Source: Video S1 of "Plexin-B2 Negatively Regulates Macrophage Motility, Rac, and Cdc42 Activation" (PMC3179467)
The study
The authors rebuild the immune system of irradiated mice with fetal liver cells that have or lack Plexin-B2 (wild type or Plxnb2 −/−), grow macrophages from their bone marrow, and compare the two genotypes in tests of macrophage function, including live imaging on glass with or without the cytokine M-CSF.

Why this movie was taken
It is the wild-type, sham-treated condition (warmed DMEM medium only, no added M-CSF) of a set of four; the others are wild type with M-CSF and Plxnb2 −/− with and without M-CSF. The label reads "WTnotrt", cell name "BMMac" (bone marrow macrophages). Cells were plated sparsely on a glass-bottom dish in complete medium and rested overnight. Single panel, grey phase contrast, 20× objective, no fluorescent marker. 31 frames, one every 5 min for 2.5 h; the clock is printed at bottom right. Scale bar 10 µm, bottom left.

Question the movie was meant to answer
How, and how much, do individual wild-type macrophages move over 2.5 h without added M-CSF, as a reference for the other conditions?

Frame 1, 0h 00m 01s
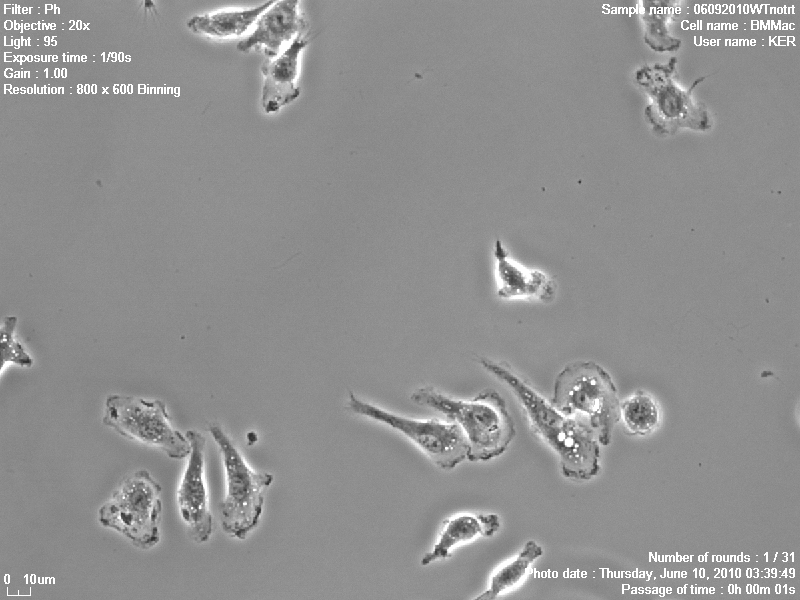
These are bone-marrow-derived macrophages from wild-type donor cells, so they should carry Plexin-B2, a semaphorin receptor that in other cells signals through Rho- and Ras-family GTPases to the cytoskeleton and adhesions. A macrophage crawls by polymerising branched actin under Rac at its front, gripping the glass through integrins and podosomes, and retracting its rear with myosin contraction under Rho. M-CSF, acting through its receptor CSF1R, normally boosts ruffling and motility. Here the cells get only warmed medium, so the movie measures the basal movement against which M-CSF and loss of Plexin-B2 can be judged.

After a night's rest the cells are attached and many are already polarised without a fresh stimulus: several spread into a thin lamella with a dark, scalloped margin, probably ruffles, and taper to a long tail at the opposite end. Others are more compact or have several protrusions, so the population is not aligned in any shared direction. Phase-bright vesicles cluster around some nuclei, probably macropinosomes or lipid droplets, which phase contrast cannot tell apart. One cell beside a spread neighbour is round, perhaps entering mitosis or poorly attached. Shape suggests which end leads, but only later frames can show who actually moves.

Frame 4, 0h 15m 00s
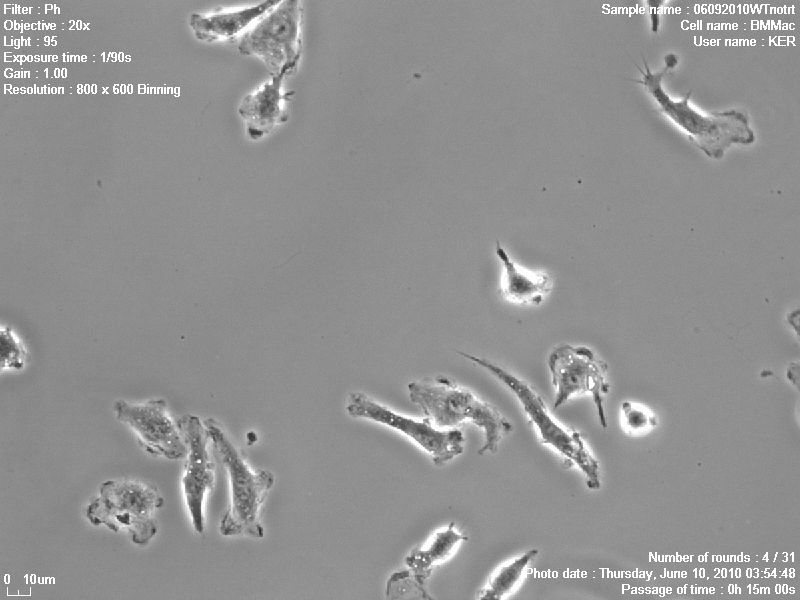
Without added M-CSF, these macrophages remodel continually, but much of the activity reshapes them rather than carrying them away. The multi-protrusion cell at the upper right polarises: it pushes out one broad lamella while retraction fibres still hold its narrow rear, so it stretches more than it translocates. Probably Rac-driven actin assembly has won at one end before adhesions release at the other.

Polarity is also reversible. In the central pair, one macrophage shrinks its broad lamella to a narrow arm and spreads its former tail, while its neighbour's tail thickens and ruffles. This corrects my earlier reading that shape suggests the leading end. The nearby long cell narrows its lamella and lengthens at the opposite end, losing most of its large phase-bright vesicles. That fits macropinosomes shrinking better than stable lipid droplets, though a focus change could contribute.

The round cell contracts and then puts out small protrusions, with no division visible.

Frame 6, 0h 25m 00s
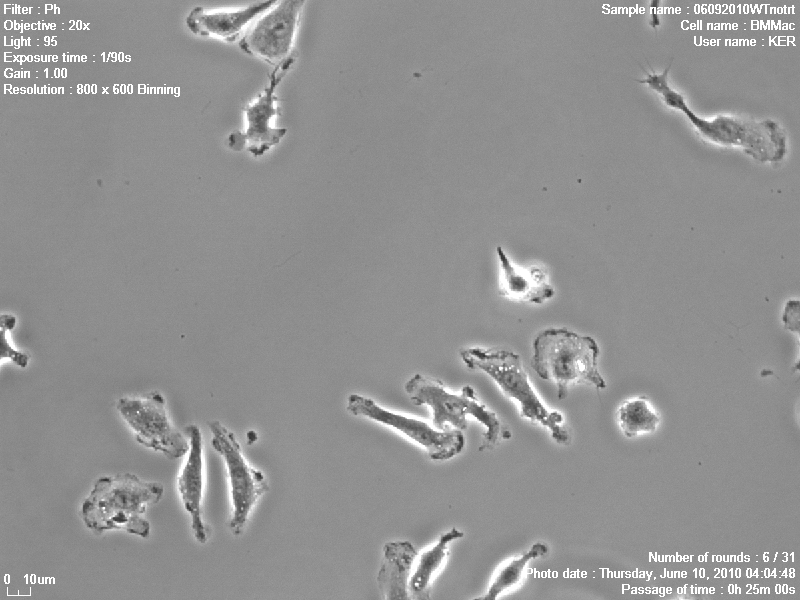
The long central macrophage reverses direction: its former tail spreads into a ruffling lamella, while the opposite end snaps back about 25 µm, mostly within the first five minutes. The new front hardly advances, so the body shortens more than it travels. Probably Rac-driven actin assembly restarts at the old tail while Rho-driven contraction frees the other end. Phase-bright vesicles return just behind the new ruffles, strengthening the macropinosome reading, though without a tracer uptake is unproven.

Its neighbour widens a ruffled crescent front, draws in its two tails and shifts forward, coupling protrusion to rear release. The upper-right cell advances its lamella roughly 14 µm, but its fibre-anchored rear stays put and the neck between them thins, suggesting that adhesion release limits its movement.

The round cell flattens and loses much of its halo without dividing, favouring re-spreading over mitosis. The lower-left group reshapes with little net movement, so basal motility varies widely between cells.

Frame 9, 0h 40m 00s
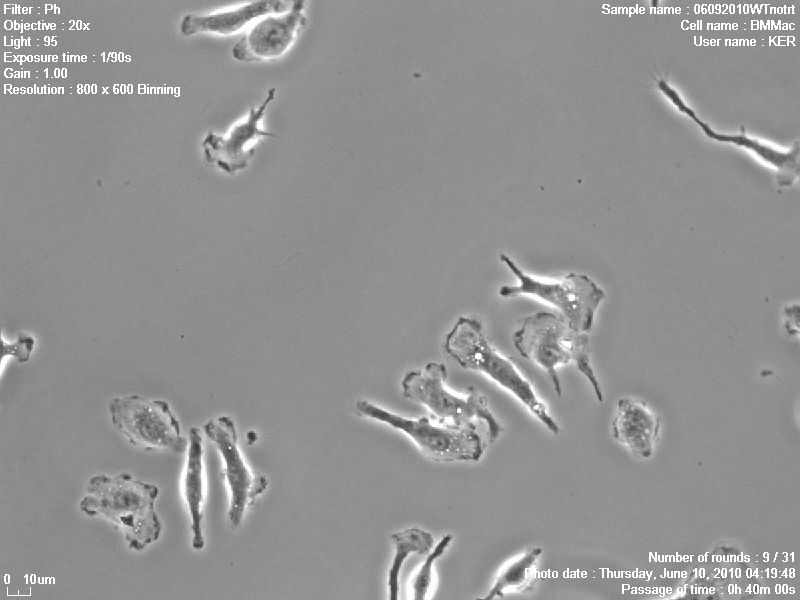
Rear release, rather than protrusion alone, again determines which wild-type macrophages travel without added M-CSF. The cell near the top frees its tail from the neighbour above within about five minutes, then holds lobes on two sides. One becomes the ruffled front while the other shrinks to a spike, and the body moves a little under 10 µm. Probably the Rac-driven protrusions compete until one wins.

The compact macrophage above the crescent-shaped cell spreads a lamella about 20 µm while its tail stays anchored. As it meets that neighbour, the neighbour loses its ruffled margin on the contacted side; contact inhibition is possible, but overlap may hide the edge. The neighbour's tails now stretch again, so its earlier coupling of protrusion to release was temporary.

The reversed long cell now advances its new front, with fewer, larger phase-bright vesicles behind it, compatible with macropinosome fusion. The formerly round cell flattens and ruffles, supporting re-spreading, while the lower-left group barely relocates.

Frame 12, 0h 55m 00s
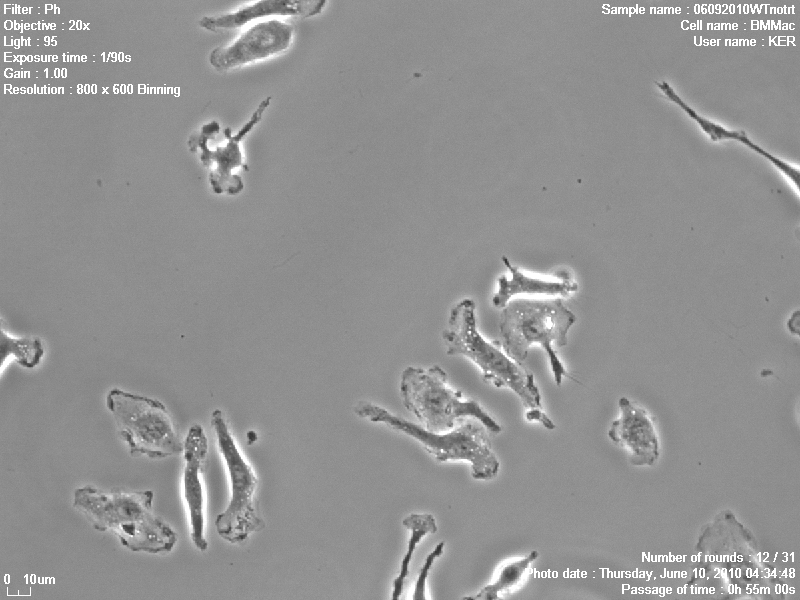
Protrusions that fail to hold are withdrawn, and without added M-CSF these macrophages keep re-choosing their front. The macrophage above the crescent-shaped cell loses the lamella it had just spread: within ten minutes it narrows, then shortens toward the still-anchored tail. Probably Rac activity fell and contraction pulled the sheet back.

As it withdraws, the crescent cell spreads a new lamella on the formerly contacted side. Its margin was still absent there with the neighbour thinned, so contact inhibition now looks likelier than mere overlap. Its two tails also merge into one and shorten, leaving a retraction fibre.

The cell near the top splits into competing ruffled lobes around a rounded body, correcting my suggestion that one front had won. The upper-right cell carries its body out of view, its anchored rear drawn into a long thread.

The reversed cell's large vesicles give way to many small ones, so fusion is not sustained. One lower-left cell flips its ruffles end to end with little travel.

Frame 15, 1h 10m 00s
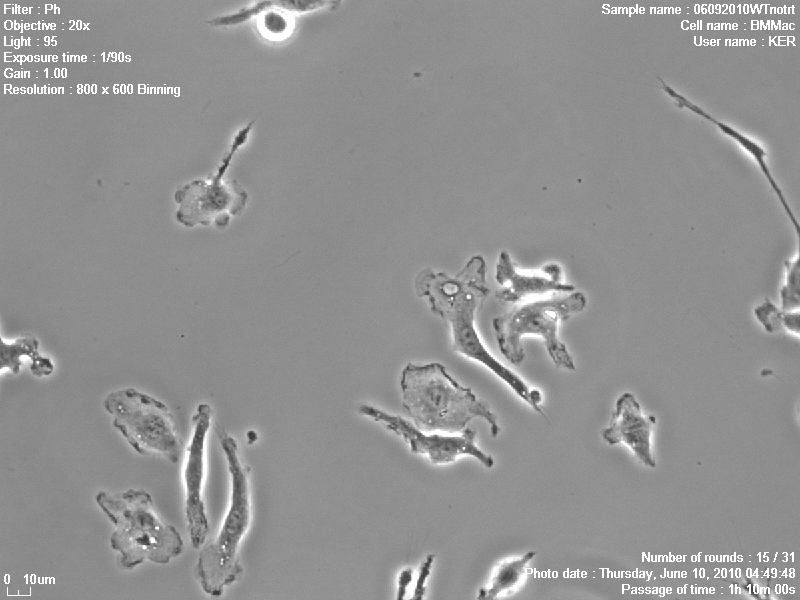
Several fronts that had been wavering now commit, so without added M-CSF these macrophages do make bursts of real travel. The cell near the top resolves its competing lobes into one sheet within ten minutes and moves its body about 17 µm, its tail trailing behind; probably one Rac-driven protrusion gained adhesion. The reversed cell pushes its front forward nearly 20 µm, then forks it, while a large phase-bright vesicle reappears there within five minutes, compatible with a new or fused macropinosome. In the static lower-left group, one cell now extends its lamella over 20 µm.

The crescent cell instead loses polarity: its tail withdraws within five minutes, re-extends and ruffles, beside two other arms. The upper-right cell's rear thread stays anchored but swings as its body apparently moves along the field edge.

At the top, a flat macrophage rounds up within five minutes and stays round. This fits mitotic rounding, but detachment is possible and no division is visible yet.

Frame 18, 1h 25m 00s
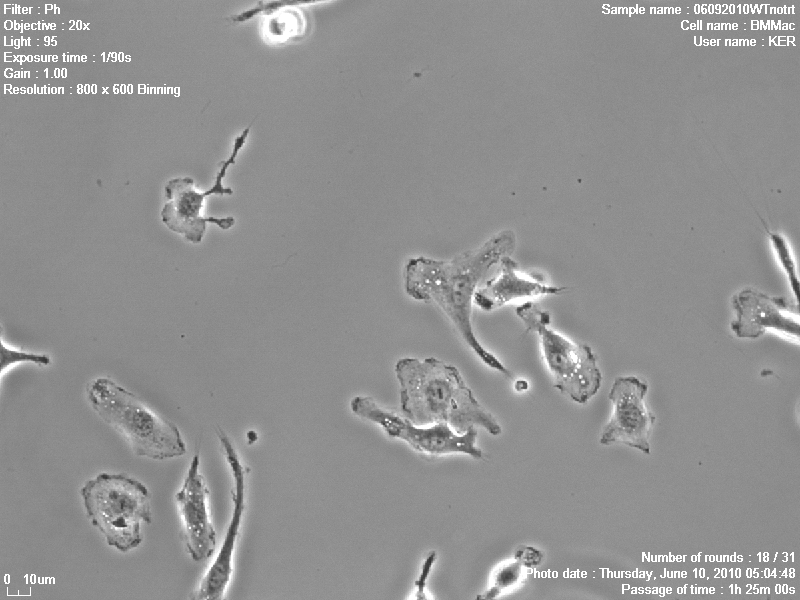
Release of the rear now catches up with protrusion, and several macrophages convert stretch into travel. The upper-right cell's rear, held through the earlier frames, finally lets go: it recoils about 45 µm within five minutes and roughly 80 µm in all, leaving fine retraction fibres. Probably stored tension and Rho-driven myosin contraction overcame weakening integrin adhesions.

The crescent cell regains polarity. One of its three arms widens into a ruffled lamella, the others withdraw, and the body shifts about 20 µm, mostly within ten minutes. Phase-bright vesicles then collect behind the new front, as expected for macropinosomes.

The reversed cell still feeds two lobes, but its tail retracts about 20 µm and leaves behind a small round body that had clung to it. The cell near the top advances while two anchored stalks trail behind. In the lower-left group, one elongated cell follows its new lamella, carrying its nucleus about 25 µm as its fixed tail stretches thin; the spindle cell beside it withdraws its upper end about 20 µm.

At the top, a second bright, round outline appears beside the rounded cell. Cytokinesis would explain it, but the new body is out of focus and chromosomes cannot be seen, so a bleb or an overlapping cell remains possible.

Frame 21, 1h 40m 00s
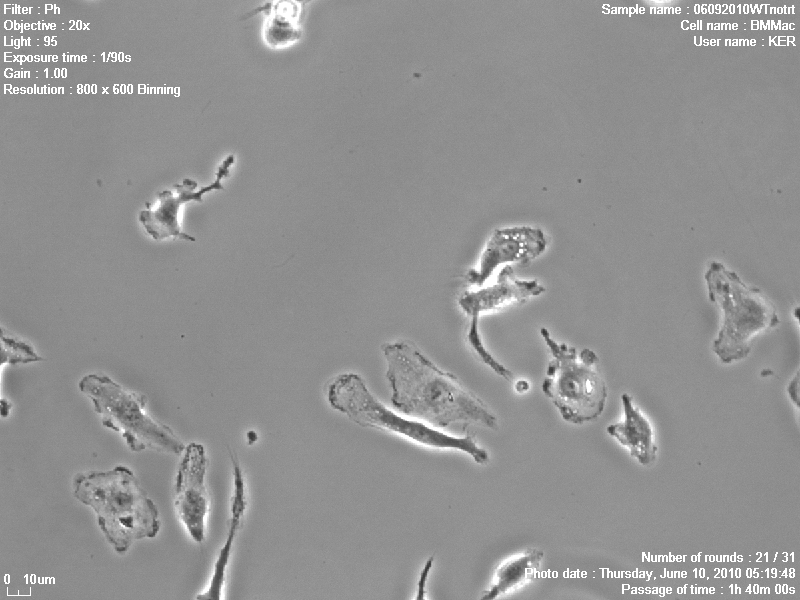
The reversed long macrophage finally settles the contest between its two fronts. One lobe collapses, mostly within five minutes, while the other keeps its ruffles and draws the nucleus about 25 µm toward it, as expected if Rac activity concentrates at one front and Rho-driven contraction removes the loser. Its tail stays stretched toward the small round body, though overlap with its neighbour obscures the connection, and vesicles again gather behind the winning front.

The crescent cell loses the polarity it had regained: new ruffles and knobs appear around its body while its tail shrinks to a stub. Its scattered vesicles disappear, leaving the bright, angular inclusion it has carried beside its nucleus since the start. Such a lasting object is probably an ingested particle or crystal rather than a macropinosome.

At the right edge, a macrophage brings its body into view behind a broad lamella and frees its narrow rear by the end. The cell near the top moves roughly 10 µm, retracting one stalk and shortening the other. The elongated lower-left cell carries its body out of the field, its tail still attached to the glass.

The rounded cell now forms two adjoining bodies, one dull and near the glass, the other bright and probably raised. Division is the likelier reading, but a large bleb or an overlapping cell remains possible.

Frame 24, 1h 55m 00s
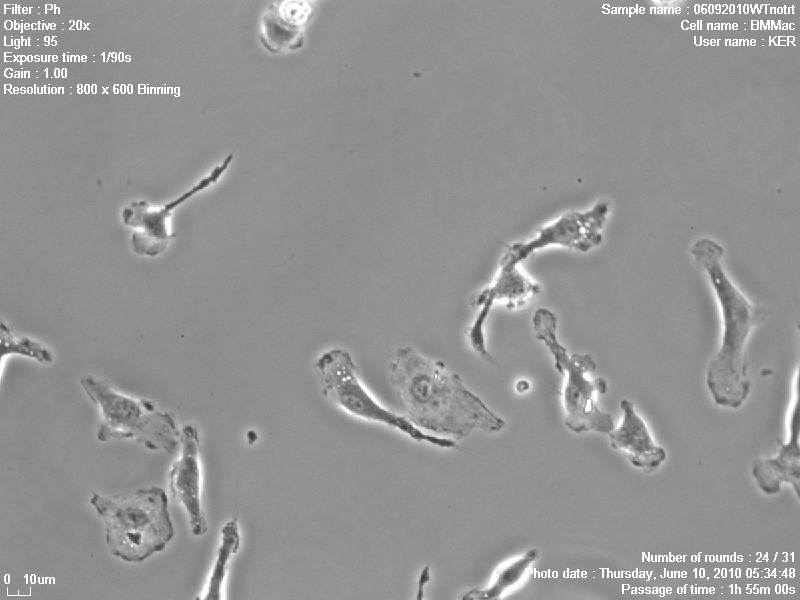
Wild-type macrophages that keep one front travel, while those with two stretch in place. The reversed long cell is now persistent: its front advances steadily, nearly 30 µm in fifteen minutes, and its nucleus follows by over 20 µm. Its tail, crossed by the overlapping neighbour, pulls away from the small round body. One central-pair macrophage also advances, shortening its tail as vesicles gather behind its front. In the lower-left group, the cell whose body has left the field withdraws its tail about 30 µm, leaving retraction fibres.

By contrast, the right-hand macrophage builds lamellae at opposite ends, drawing in its side corner and lengthening from about 40 to 70 µm. Probably balanced Rac-driven fronts pull against each other.

The crescent cell narrows, regrows its stub into an arm with a spread tip, and touches the small macrophage, whose ruffles then gather at the far end, compatible with contact inhibition.

At the top, one adjoining body spreads a ruffled rim while the other stays round and bright, probably still lifted off the glass. Daughter cells can re-attach at different times, so this asymmetry does not count against division.

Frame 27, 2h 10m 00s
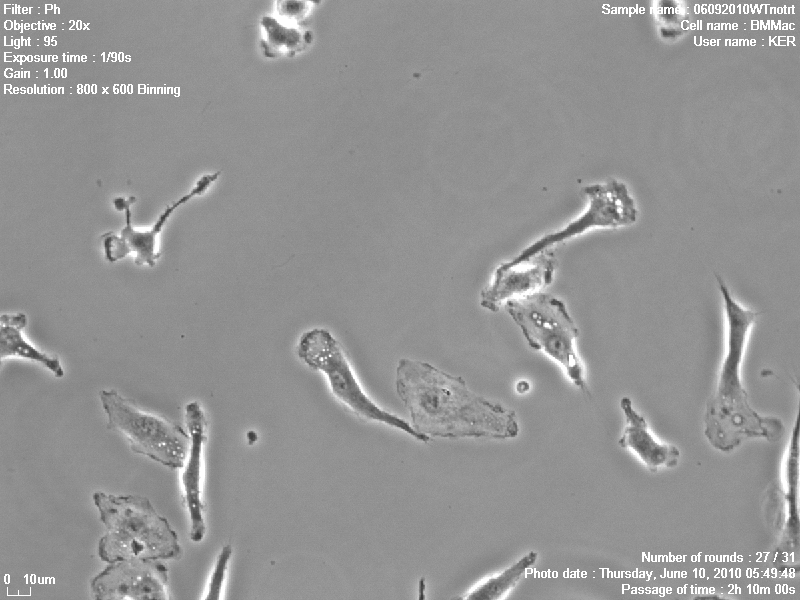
Two contests between opposing fronts resolve, and rear release turns the winner into travel. The crescent cell's thin arm becomes its broad, ruffled front within five minutes. Its old end then breaks contact with the small macrophage, tapers and retracts, carrying the nucleus roughly 20 µm. A ring-shaped ruffle on the new lamella gives way within five minutes to a vesicle cluster, the best support yet for macropinocytosis, while the angular inclusion stays at the rear. The front stops on reaching the macrophage above, compatible with contact inhibition.

The right-hand cell loses its upper lamella to a spike while its lower front advances nearly 20 µm and adds a side lobe, probably as Rac activity concentrates there.

The reversed cell keeps advancing. The last of the tail that crossed its neighbour disappears. It was continuous with the reversed cell before the two overlapped, so it was probably that cell's old rear retracting, though overlap hides how it ended.

By contrast, the cell near the top draws one lobe into a knobbed stalk and shrinks its lamella, so polarity again fails to hold.

At the top, the bright body settles into focus as a second dark-centred cell beside the first, which strengthens the case for division.

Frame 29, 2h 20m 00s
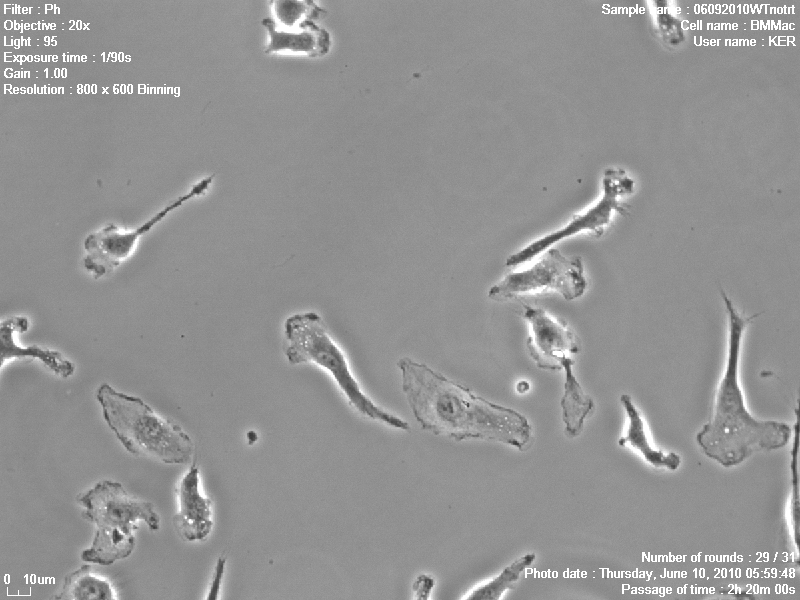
Contact with a neighbour seems to turn a macrophage round, even without added M-CSF. The crescent cell reverses again. Within five minutes its old tail pushes out a thin stalk with a spread tip, which widens into a leaf-shaped lamella about 20 µm beyond the old end. The front that met the macrophage above then narrows and pulls off, leaving retraction fibres, while that macrophage spreads a ruffled lamella away along its other side. Separation of both cells fits contact inhibition, probably through local Rac loss and Rho-driven contraction. Spontaneous reversal remains possible, and the central pair lay side by side for most of the recording without such repulsion. In fly hemocytes, however, repulsion needs contact between moving lamellae rather than with a rear (PMC4398973). The vesicles near the withdrawn front are no longer distinct, but the angular inclusion stays beside the new stalk.

Elsewhere the cell near the top absorbs its knobbed stalk, rebuilds one lamella and shifts about 10 µm, its long stalk still anchored. The reversed long cell frees its tail from its neighbour, and a narrow lower-left cell withdraws its upper end about 25 µm, becoming compact. The right-hand cell advances only slightly, holding two lobes. At the top, the second body also puts out ruffles, as a re-attaching daughter cell would.

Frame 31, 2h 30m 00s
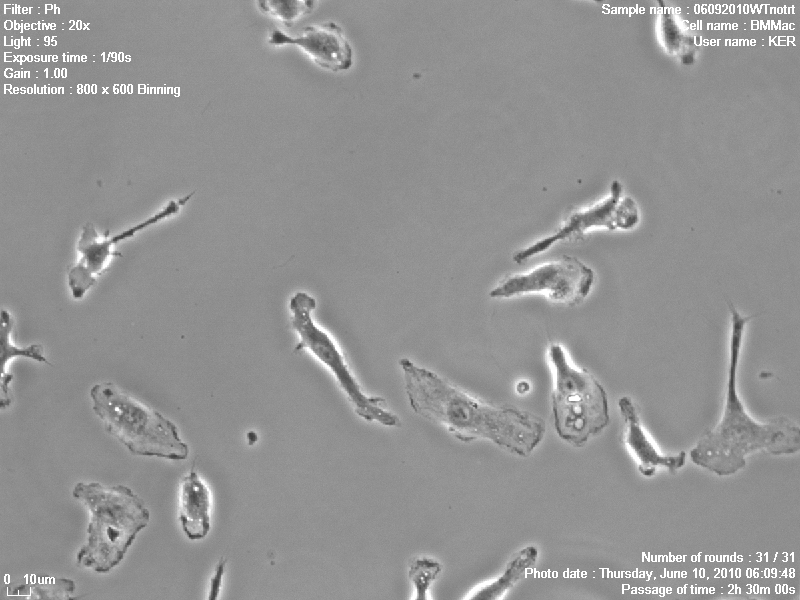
Reversal becomes real travel in the crescent cell. Its leaf-shaped front first broadens into a lamella while the body thins. Within the next five minutes the nucleus moves roughly 20 µm through the neck into the lamella, and the rear retracts, leaving fibres, probably by Rho-driven contraction once adhesions weaken. Several large round vesicles appear in the new lamella in the same five minutes, as expected for macropinosomes, and differ from the angular inclusion that travels with the nucleus.

At the top, the lower of the two bodies polarises and pulls away from its partner, which is itself ruffling. Two separate, crawling cells exclude a bleb and make division the best explanation of the earlier rounding, although the split itself was not resolved.

The central-pair macrophage that had been advancing narrows its front as its tail spreads a small ruffled foot, so its persistence is fading. The reversed long cell splits its front again, one lobe shrinking to a spike, with little travel. The long stalk of the cell near the top slips about 12 µm, partly releasing its rear.

Without added M-CSF, wild-type macrophages thus remain active, but movement is intermittent, reversible and unequal between cells.

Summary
A macrophage travels when one front holds and its rear lets go. In other work, Rac-driven actin assembly builds fronts, while Rho-driven myosin contraction and integrin release free the rear; this unlabelled movie shows only the resulting shapes. Without added M-CSF, fronts formed and failed throughout. The long cell reversed by 0h 25m, and the cell above the crescent cell withdrew a fresh lamella by 0h 55m. Travel came in bursts: the cell near the top committed at about 1h 10m, a long-held rear at the upper right recoiled about 80 µm by 1h 25m, and the long cell settled on one front between 1h 40m and 1h 55m. The crescent cell changed polarity several times, reversing at 2h 20m after touching a neighbour and moving its nucleus through a narrow neck by 2h 30m. Vesicles often gathered behind ruffled fronts, as expected for macropinocytosis; the crescent cell's angular bright inclusion, present throughout, is something else. One macrophage rounded by about 1h 00m, a second body appeared beside it between 1h 15m and 1h 25m, and both had spread by 2h 30m. Division is the best explanation, though the split itself was not resolved.

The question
The movie answers this partly. "How" is clear: movement is intermittent, reversible and not aligned between cells. "How much" varies widely. From 0h 00m to 2h 30m, the body of the cell near the top moved about 115 µm net, roughly 0.75 µm/min, despite its pauses. The long cell's nucleus moved about 90 µm, less surely because of overlap, and one central-pair cell about 60 µm. The crescent cell ended within about 10 µm of its start despite large excursions. In the lower-left group some cells barely moved, while one left the field after 1h 25m. The frames at 0h 55m to 1h 25m and 2h 10m to 2h 30m show the bursts and reversals. One field, with cells leaving it, gives no reliable population speed, and M-CSF and Plexin-B2 effects need the other movies. The wild-type M-CSF movie begins on this same field about half an hour later, so those two movies share cells but also differ in elapsed time.

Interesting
1. Contact sometimes preceded withdrawal (0h 40m to 0h 55m, 2h 10m to 2h 20m). This could be contact inhibition spacing macrophages apart. Confidence is low to moderate, because isolated cells also reverse and the central pair stayed side by side for most of the movie. Reversal rates after contact between lamellae could be compared with those of isolated cells, with a Rac activity sensor at the contact.

2. Vesicles appeared behind new ruffles within five minutes, most clearly at 2h 10m and 2h 30m. Unstimulated macrophages are known to ruffle and take up fluid constitutively (PMC4823870), so basal macropinocytosis may follow each new front. Confidence is moderate to good for the association, lower for uptake. Fluorescent dextran with faster imaging, with and without the Na⁺/H⁺ exchange inhibitor EIPA, would test it.

3. A small round body, about 5 µm across, clung to the long cell's rear from 0h 20m, was carried with the tail, and was left behind by 1h 25m. It remained in place at 2h 30m and in the M-CSF movie that follows. It may be a shed cell fragment; it looks large for a typical migrasome. Confidence is low, since a particle stuck to the cell is possible. Membrane and DNA dyes, and a migrasome marker such as tetraspanin-4, would help.

